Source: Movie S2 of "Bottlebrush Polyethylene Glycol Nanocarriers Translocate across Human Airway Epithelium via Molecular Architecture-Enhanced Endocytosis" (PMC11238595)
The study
The authors make a large, wormlike bottlebrush polyethylene glycol polymer (PEG-BB), intended as a drug carrier for the lung, and test how it interacts with mucus, the periciliary layer and cells in cultures of primary human bronchial epithelial cells grown at an air-liquid interface until they differentiate.

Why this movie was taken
In the intact layer, cells are packed together, so single cells are hard to judge. Cultures were treated with PEG-BB (probably 10 µL of 1 mg/mL on the apical side, overnight; not stated for this movie), then loosened with Accutase, scraped off and placed between coverslips for confocal imaging with a 63× oil objective. Green is fluorescein built into PEG-BB; grey appears to be transmitted light. There is no nuclear stain mentioned. The supplement's movie list says a ciliated cell is shown. Single panel, 300 frames; whether they are successive times or depths, and the interval, are not stated. Scale bar 10 µm.

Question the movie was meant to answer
Where is the PEG-BB signal in relation to individual airway cells and their parts?

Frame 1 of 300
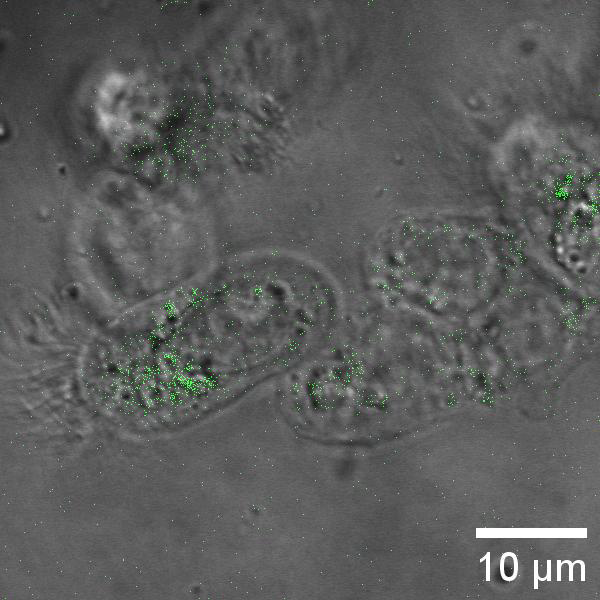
Ciliated cells line the human airway and keep it clean: motile cilia on the apical face beat within the periciliary layer and push the overlying mucus along. Beneath the cilia, the apical cytoplasm normally holds basal bodies, many mitochondria and the endosomes and lysosomes that sort material taken up from the surface, while the nucleus sits closer to the base. A large PEG-BB polymer could stay among the cilia, stick to the membrane or be endocytosed, and separating the cells lets these possibilities be compared cell by cell.

The detached cells still hold their shape here. The most complete one keeps its cilia at one end and a large oval body, probably its nucleus, toward the other. PEG-BB fluorescence gathers in clumps in the cytoplasm between them, is sparse over the nucleus, and over the cilia barely exceeds the scattered single-pixel noise. That pattern suggests polymer held in endosomes or lysosomes, though without an organelle marker or untreated control, autofluorescence remains possible. Uptake appears uneven: neighbours carry smaller clusters, one cell has a bright patch beside refractile granules, and the rounded cell above the ciliated one is nearly empty at this focus. A second, defocused ciliated cell shows diffuse signal below its tuft. One frame cannot show whether cilia are beating.

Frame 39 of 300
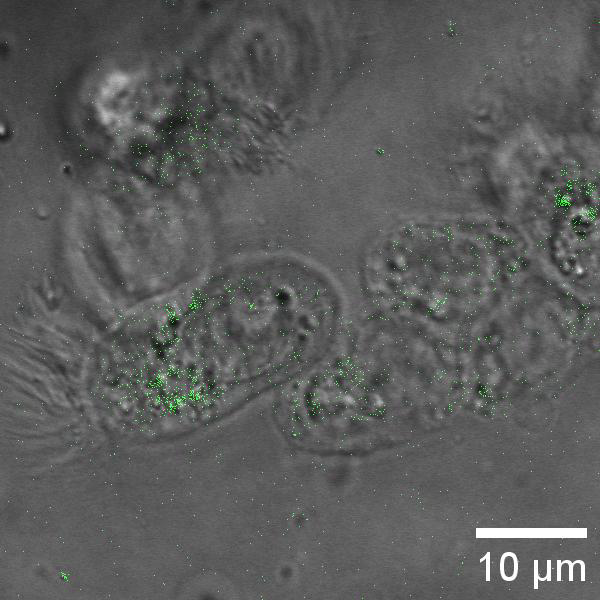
The ciliated cells are still alive and beating after detachment. The best-focused cell's cilia pass through short, curved and long, swept postures that return about every five frames, and its body rocks with them by roughly 1.2 µm. A steady focal sweep or passive drift would not repeat like this, so these are successive times. Beating needs ATP-driven dynein. Motion is progressively out of step along the lines of each frame, as if scanning one frame took about as long as one beat, so the true beat is probably several times faster than it looks. The order of postures may even run backward, though mechanical lag across the cells could contribute.

PEG-BB does not follow the cilia: its signal stays in the cytoplasm between tuft and nucleus, arguing against polymer coating the cilia as the main store. Clumps there regroup and brighten with the same five-frame rhythm, so tilt through focus explains this better than vesicle traffic. The neighbour with refractile granules keeps its bright patch and also shows moving, hair-like projections, so it is probably ciliated too. A few fluorescent specks drift through the medium, possibly polymer-bearing debris; none is seen leaving a cell.

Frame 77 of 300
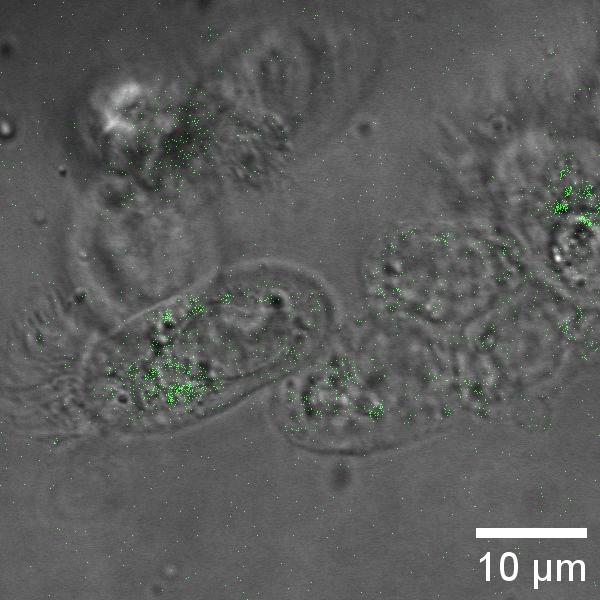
The cilia keep beating and the cell keeps rocking with them. The best-focused cell's tuft alternates between long, swept strands and a shorter, blurred fringe, each returning about every five frames, while the cell body swings by about 1.4 µm. The rounded and refractile cells beside it rock at the same pace, so the group is probably shaken by this drive. The granule-rich neighbour's bright PEG-BB patch instead waxes and wanes about every four frames, so its own cilia probably rock it at a different rate. The fluorescent specks seen in the medium at frame 39 have gone from view, probably carried off by stirring or drift.

PEG-BB keeps its place inside the cell through all this. The main clump remains between tuft and nucleus, and a smaller one persists beside dark granules along the cell's edge. The nuclear outline is clearer now and encloses little signal. A dark granule at the opposite end stays almost unlabelled, so the signal marks only some compartments, consistent with endosomes or lysosomes. The clump's spread and brightness rise and fall with the rocking, so neither new uptake nor release is evident.

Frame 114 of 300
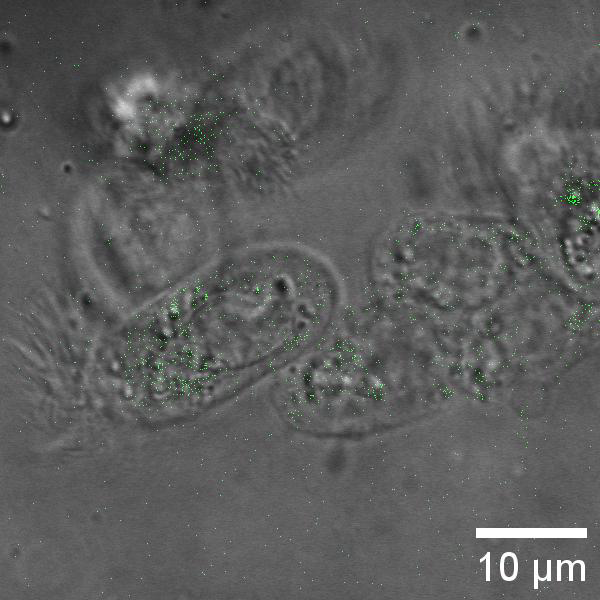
The best-focused cell is still beating its cilia: the tuft runs repeatedly through blurred, swept and curved shapes and is now a fan of distinct, fairly straight strands. The granule-rich neighbour's cilia also change posture and now extend as long, parallel shadows. The ciliated cell body keeps rocking by about 1.4 µm in time with its tuft, probably because beating cilia pull on a cell no longer anchored in an epithelium.

PEG-BB remains in the cytoplasm between tuft and nucleus, and the fanned cilia carry almost none. The main clump looks looser now, but it was compact shortly before, and nearby granules have turned from dark to bright, so a focus change is likelier than dispersal. A small cluster recurs beside the dark granule near the opposite end, refining the earlier note: the granule itself is unlabelled, but polymer-bearing vesicles probably lie close by.

A roughly 1.5 µm particle near the neighbour's cilia shows signal on passing through focus, then little; it may be polymer-bearing debris, with no visible cell of origin.

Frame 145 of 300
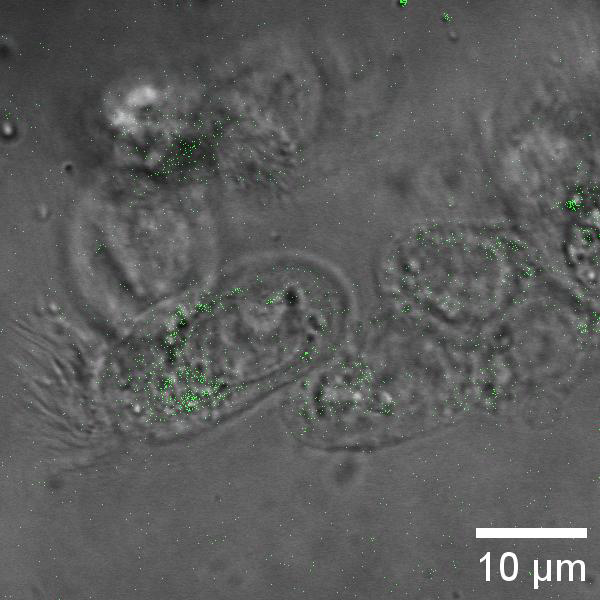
The ciliated cell is still rocking in time with its cilia. Its tuft goes from the straight fan to bent, bunched strands, the postures in between now returning about every six frames, and the cell swings by about 1.5 µm at the same pace. The rounded and refractile cells beside it keep this rhythm too. The repetition excludes simple drift, so ciliary thrust on unanchored cells is the likeliest cause. The slower pace than at first need not mean weaker cilia: if the beat is undersampled, a small change in its true rate would do this.

PEG-BB travels with the cell. The main clump between tuft and nucleus is compact again, supporting a focus effect rather than dispersal at frame 114. A second string of signal follows granules along the cell's edge, and the cluster beside the dark granule near the opposite end recurs and moves with it. Polymer held in vesicles among these granules would behave this way. The cilia remain almost unlabelled.

Labelled specks reappear in the medium, probably drifting debris; none is seen leaving a cell.

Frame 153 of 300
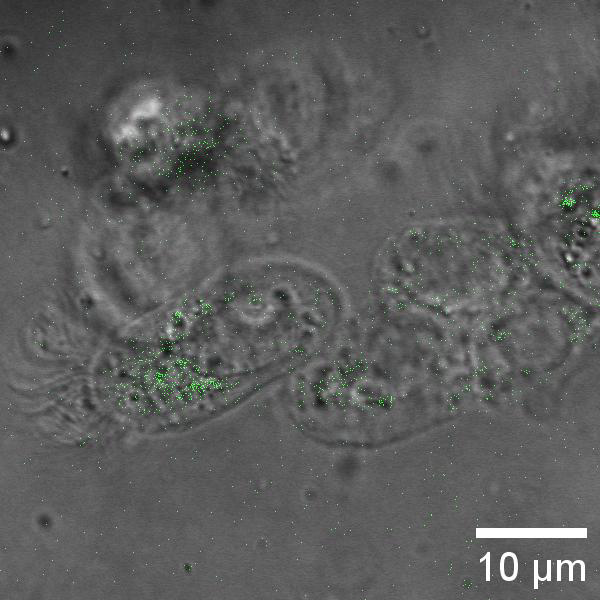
The beating cilia are probably rocking the cell that bears them. The best-focused cell's tuft goes from downswept strands through long, extended ones to curved, hooked shapes, then a blurred fringe, and much of that order repeats before ending hooked again. The cell body and its dark granule also swing back and forth by roughly 1 µm, returning to similar positions with similar ciliary postures, as in the earlier rounds. This supports ciliary thrust on an unanchored cell. Sparse sampling of a fast beat could mimic this slow cycle, so frequency remains unknown.

The main PEG-BB clump and the string along the cell's edge stay with the cytoplasm and granules as the cilia move past, as expected of vesicle-held polymer. The granule-rich neighbour's second bright spot comes and goes, probably as rocking carries it through focus, so it does not show new uptake.

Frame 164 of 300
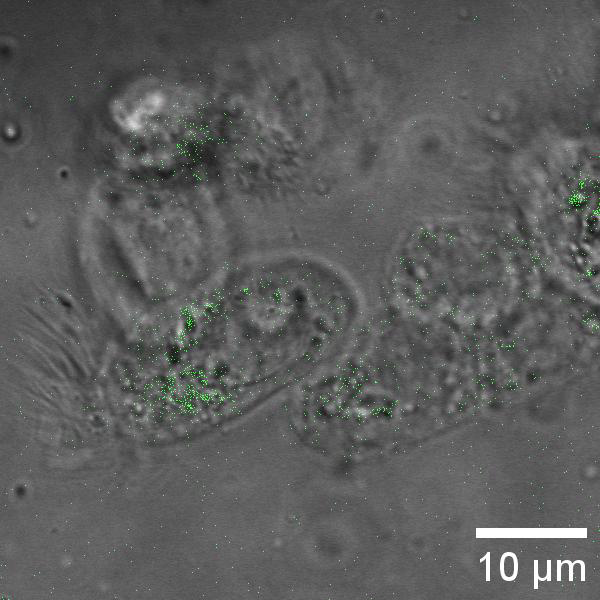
The cells' rocking goes through a larger swing, probably driven by the cilia. The best-focused cell first sways by under 1 µm and comes back. By the end it has moved about 1.5 µm away from its cilia side, carrying its dark granule, while small specks on the glass barely shift. Its tuft passes from hooked through downswept and curved shapes to a straighter fan. Whether this larger swing reverses is not yet visible.

The rounded cell beside it tilts too: its edge groove sharpens during both outward swings, and at the larger one its granular interior comes into view. PEG-BB signal there stays sparse, so focus alone is less likely to explain its near-emptiness, and uptake probably does differ between neighbours.

In the ciliated cell, the main PEG-BB clump looks looser again as the tuft fans out, as at frame 114. That recurrence favours tilt through the focal plane over vesicle dispersal. The edge string keeps to its granules, and the cilia remain almost unlabelled.

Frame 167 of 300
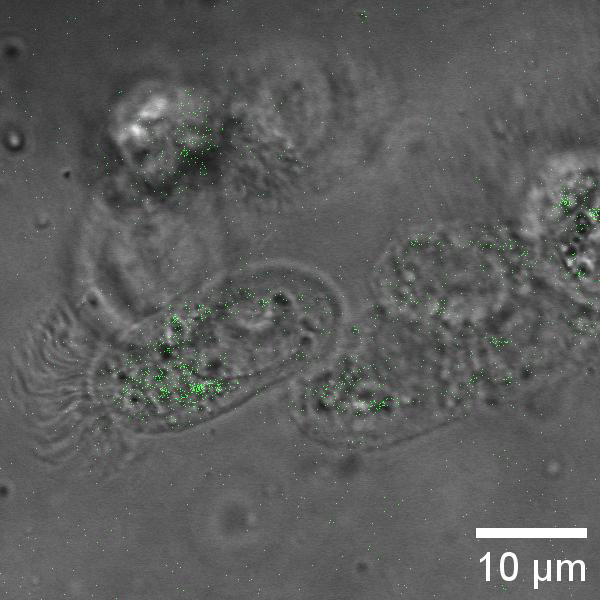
The larger swing reverses, so it too is a rock rather than lasting displacement. Within three frames the dark granule of the best-focused cell returns about 1.7 µm toward its cilia side, while specks nearby shift much less. The tuft meanwhile goes from a fan to extended strands and then to a tight row of bent cilia. Ciliary thrust remains the probable cause. The similar bends along the row could reflect coordinated beating, but scanning moving cilia line by line can also make them look wavy. A small particle beside the tuft jumps about 2 µm toward the rounded cell, back to where it lay four frames ago. It is therefore probably tethered or trapped there and pushed to and fro by the cilia rather than swept along by net flow.

The tilt brings the apical border and cilia into sharper focus. PEG-BB signal now reaches through the cytoplasm toward the ciliary base, with a dense patch nearer the nucleus, but the cilia still show almost none, so defocus is unlikely to explain their lack of label. The edge string returns with its granules, as vesicle-held polymer would.

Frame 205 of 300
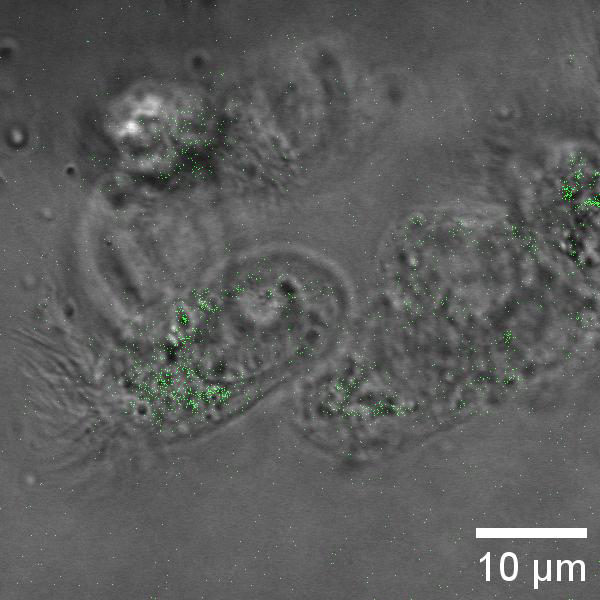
The ciliated cell keeps rocking, again probably driven by its own cilia. Its tuft and dark granule run through about six rounds, six to seven frames apart, between curved, bunched cilia and a straighter, splayed fan. The granule-rich and tilting neighbours now rock visibly faster, about every four to five frames. They are probably driven mainly by the granule-rich cell's own cilia, so the cluster holds two independent beats. The ciliated cell's apical border blurs in outward phases, so the thinner PEG-BB signal near the ciliary base then probably reflects tilt rather than transport away from it. The edge string stays with its granules, and the cilia remain almost unlabelled.

The tilting neighbour shows where its smaller load lies: faint PEG-BB signal repeatedly lines the granular rim of a smooth oval, probably the nucleus, and is sparse inside. A small cluster below it recurs and shifts with the cell, which favours a real compartment over photon noise. Similar nuclear sparing in two cells fits cytoplasmic vesicles, though no marker confirms them. The granule-rich cell's bright patch varies with tilt, at that cell's own pace, without clear new uptake.

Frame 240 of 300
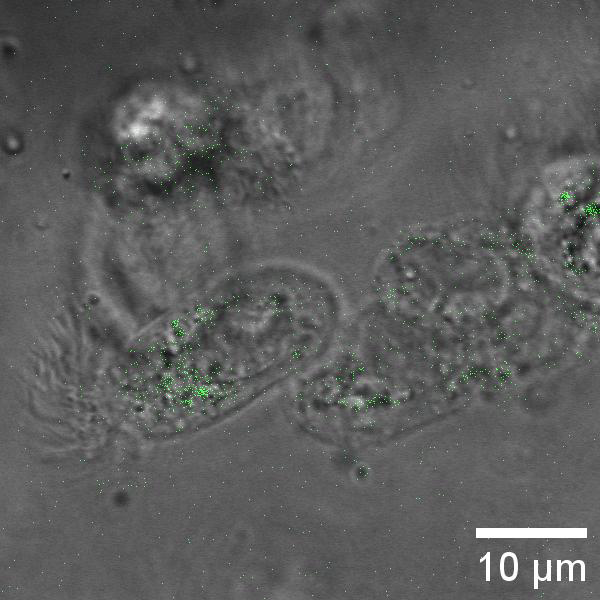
Two groups of cells are probably being rocked by two sets of cilia. The ciliated cell's dark granule swings toward and away from its cilia side about every seven to eight frames, ending about 1.1 µm toward that side, and the rounded and refractile cells keep its pace. The granule-rich neighbour and the tilting cell rock about every five frames instead. Surviving contacts and stirred fluid probably pass some motion between the groups, because the lower cell shows both rhythms. The tuft passes through bunched, splayed and straight postures before ending as a curved row.

This rocking clarifies the smaller PEG-BB stores. As the granule-rich cell tilts through its own cycle, its broad patch resolves into two compact spots and then spreads again; that repetition favours different focal sections of vesicle clusters over fusion or uptake. In the tilting neighbour, a clearer oval, probably the nucleus, again lies inside a sparse rim of polymer signal.

A round particle bearing faint signal now sits beside the lower cell, but no cell is seen releasing it.

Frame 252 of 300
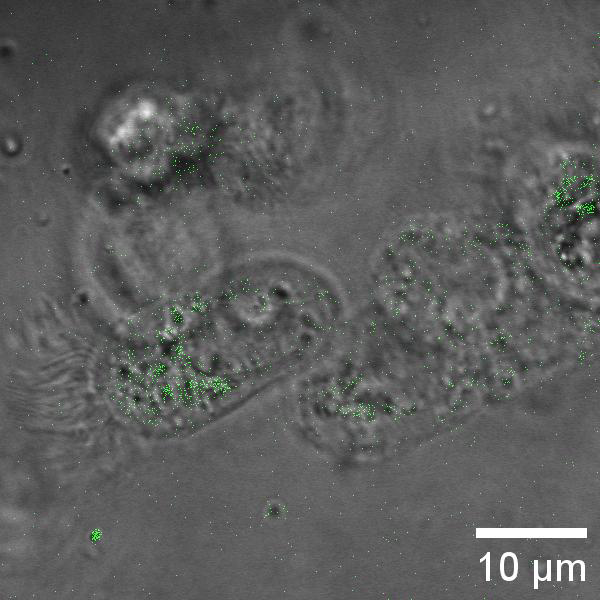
The ciliated cell goes through nearly two similar rounds of movement. Its tuft runs from a curved row to a splayed fan to long, extended strands, hooks over, then repeats the fan and extended strands. Each time the strands extend, PEG-BB signal spreads wider through the apical cytoplasm, and between these moments it looks more compact. This locking to posture strengthens the case that tilt, not vesicle traffic, reshapes the clump, though a faster beat could be aliased. The extended cilia remain almost unlabelled, as does a round body, probably the nucleolus, seen within the nucleus.

The cilia are probably still stirring the medium. The round particle beside the lower cell travels nearly 9 µm toward the cilia side, while another near the tuft wanders back and forth before moving outward. Both change between faint and bright, probably with focus, so the "unlabelled" particle at frame 167 cannot be assumed polymer-free. These are probably loose debris; no cell is seen releasing them.

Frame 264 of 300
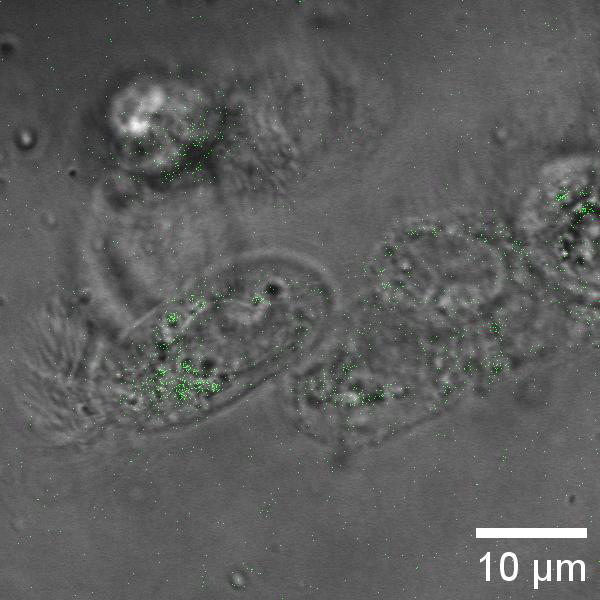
The ciliated cell is still cycling, and the cells on its side follow the same rhythm. The tuft goes from extended strands to curved, hooked and splayed postures, extends again after about eight frames, then curves and bunches once more. The refractile cell above returns to nearly the same shape and focus at each matching posture, so one periodic drive, probably these cilia, moves that group. The granule-rich and tilting neighbours keep a separate rhythm of about five frames, pointing to a second drive. The sampled rhythms are probably aliases of faster beats. The small specks called glass-bound earlier also shift by about 0.6 to 1.4 µm, so they are poor fixed references and may be stirred by flow.

PEG-BB again spreads apically with the extended strands and looks compact otherwise, as tilt predicts. A small cluster recurs beside the dark granule, overlapping the round body that the frame 252 note called almost unlabelled. It lies in line with the string of signal along the nuclear rim, so it is probably in vesicles above or below the nucleus, but this view cannot exclude nuclear signal. The two labelled particles drift a short way, then leave view.

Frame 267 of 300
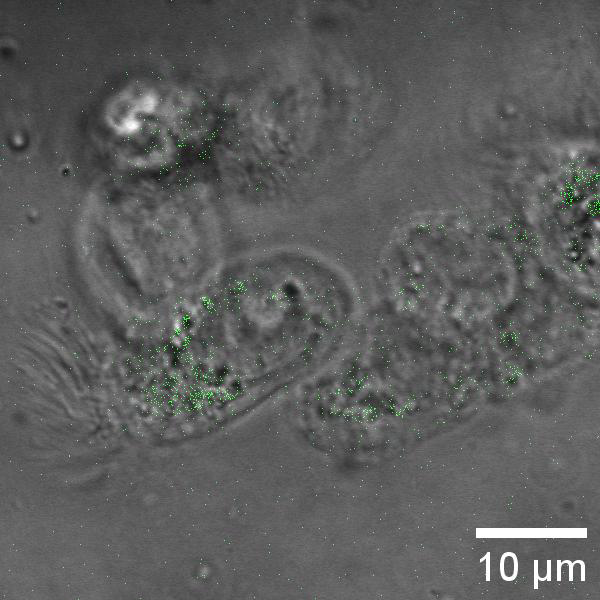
The ciliated cell makes another outward swing of its rock, probably as its cilia push against the medium. The tuft opens from bunched, curved strands into long, nearly parallel ones, while the dark granule moves steadily about 1.7 µm away from the cilia side. The refractile cell and small specks shift slightly the other way. Because the image is scanned line by line during fast motion, cells at different levels are caught at different moments of the beat, so this opposition need not be real. The tilting neighbour also keeps its own rhythm. A particle in the medium drifts about 3 µm toward the cilia side, probably with ciliary flow.

PEG-BB again spreads apically as the cilia extend, and the granule-rich cell's spots broaden, as tilt predicts. Two small clusters below the tilting neighbour's nucleus travel with it and nearly keep their spacing, as vesicles embedded in cytoplasm would. The cluster beside the dark granule fades while the nearby round body stays mostly unlabelled, favouring vesicles at another depth over nuclear signal.

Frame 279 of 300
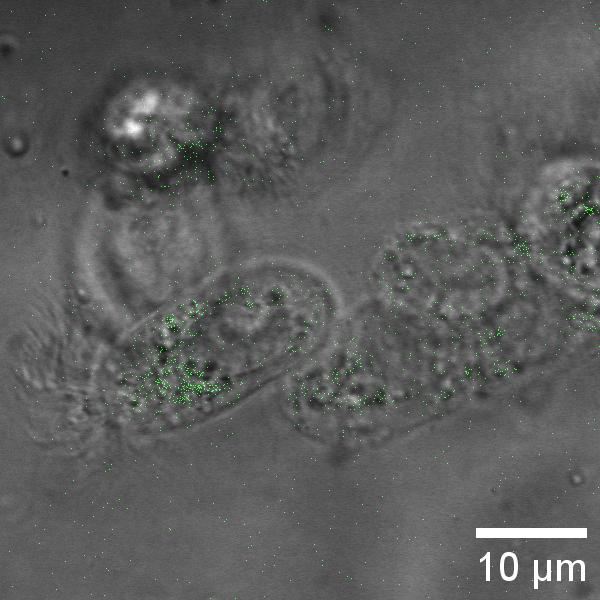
The ciliated cell runs through one more full round of its rock and half of the next. Its dark granule moves about 1.2 µm toward the cilia side, is back within about 0.2 µm eight frames after the start, then swings inward by 1.5 µm. The tuft keeps step, from long strands through splayed, curled and swept postures to long strands again, then hooks and bunches. This repeats the eight-frame rhythm of frame 264, so the ciliary drive is probably steady and not visibly weakening, though aliasing could still hide a faster beat.

On each inward swing the border with the rounded cell sharpens, and the PEG-BB string lies just inside it, among the ciliated cell's own granules. That favours internal vesicles over polymer trapped between the cells. The main clump spreads widest just after full extension and can look compact during it, so the earlier link between extension and spreading was too strict. The granule-rich cell's patch again resolves into compact spots, and the cilia stay almost unlabelled.

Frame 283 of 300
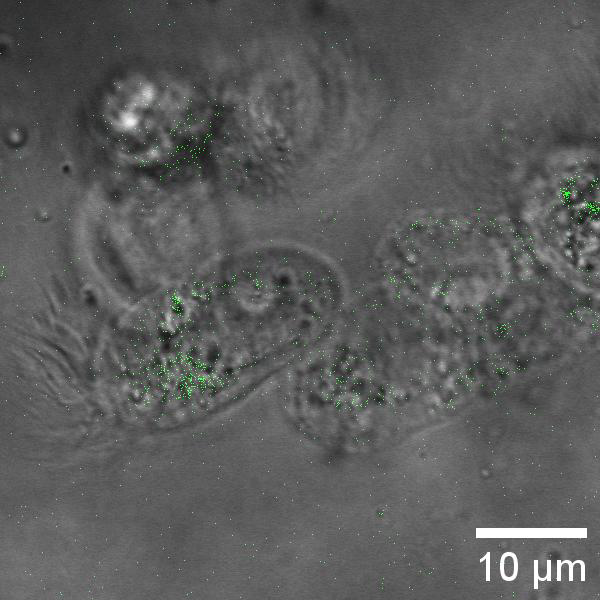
The ciliated cell completes the next half of its rock, with its cilia still the probable drive. Its tuft opens from hooked and bunched to a long fan, while the dark granule hesitates for a frame and then moves outward about 1.6 µm. This four-frame return fits the eight-frame rhythm, though that rhythm is probably an alias of a faster beat. A particle in the medium meanwhile travels steadily about 8 µm toward the cilia side, probably carried by ciliary flow, with no reversal in step with the cell.

The brightest cluster in the edge string moves about as far as the dark granule and in the same direction, as vesicles carried within the cytoplasm would. A few PEG-BB points also accompany the probable nucleolus while its outline sharpens. That weakens frame 267's case for separate depths, although transmitted light sections too loosely to prove nuclear signal.

The granule-rich cell's two spots are compact even at the ciliated cell's outward position, as expected because that neighbour tilts to its own rhythm of about five frames. The cilia remain almost unlabelled.

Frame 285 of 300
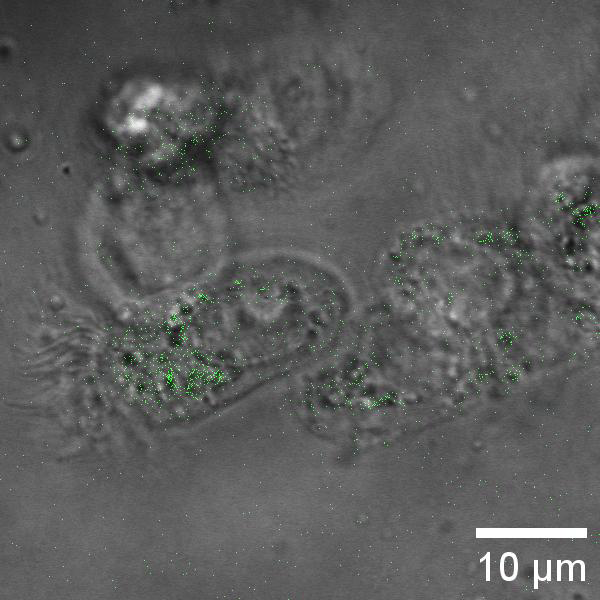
The ciliated cell is probably near the outward turning point of its rock. Its dark granule moves outward by less than 1 µm, then nearly stalls, as the tuft goes from a fan to long, nearly parallel strands and then to a row of shorter, bent cilia. A dark particle beside the tuft is carried nearly 3 µm away from the rounded cell in one frame, then also stalls, probably pushed by ciliary flow.

PEG-BB signal spreads widest as the extended cilia bend, reaching nearly to the ciliary base, which again fits tilt better than transport. The edge string's bright cluster fades over the same frames, as expected if it leaves focus.

In the lower cell, scattered signal gathers into a band along dark granules, while the smoother cytoplasm beyond stays sparse. The two clusters below the tilting neighbour's nucleus now overlie small dark bodies. Storage in or on granules, perhaps lysosomes, would explain both, but no marker identifies them. The cilia remain almost unlabelled.

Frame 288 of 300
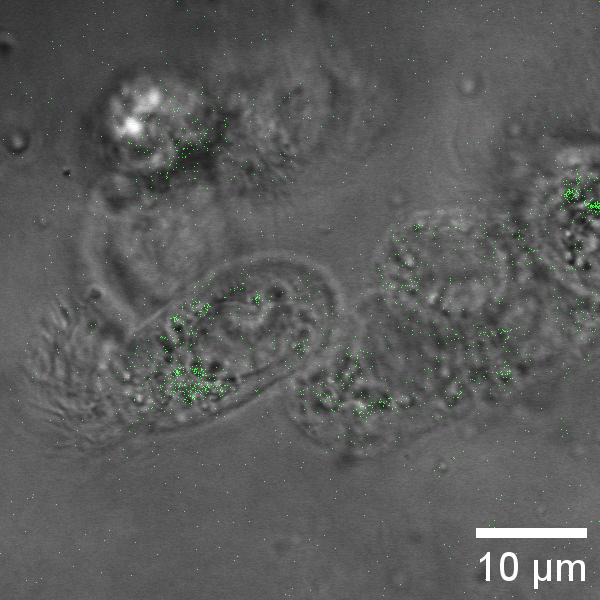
The ciliated cell swings back inward, still probably driven by its cilia. The tuft curls from long strands into a shorter brush, then into hooked, swept-back strands, while the dark granule moves about 1.3 µm toward the cilia side and nearly stalls in the last frame. The particle beside the tuft shifts little at first, then jumps about 3 µm back to where it lay four to five frames ago. It is therefore probably tethered or trapped and pushed to and fro with the beat. One in open medium drifts nearly 4 µm toward the cilia side without reversing, so net flow and this local, beat-linked push probably coexist.

PEG-BB withdraws from the ciliary base into a compact clump, and the border with the rounded cell sharpens, as tilt predicts. A compact cluster at the edge of the probable nucleolus persists and moves with the dark granule, so it is real label in that cell, perhaps a vesicle over or under the nucleus, though nuclear signal cannot be excluded. The granule-rich cell's compact spots move about 1 µm the opposite way, as can happen because that cell rocks to its own, different rhythm.

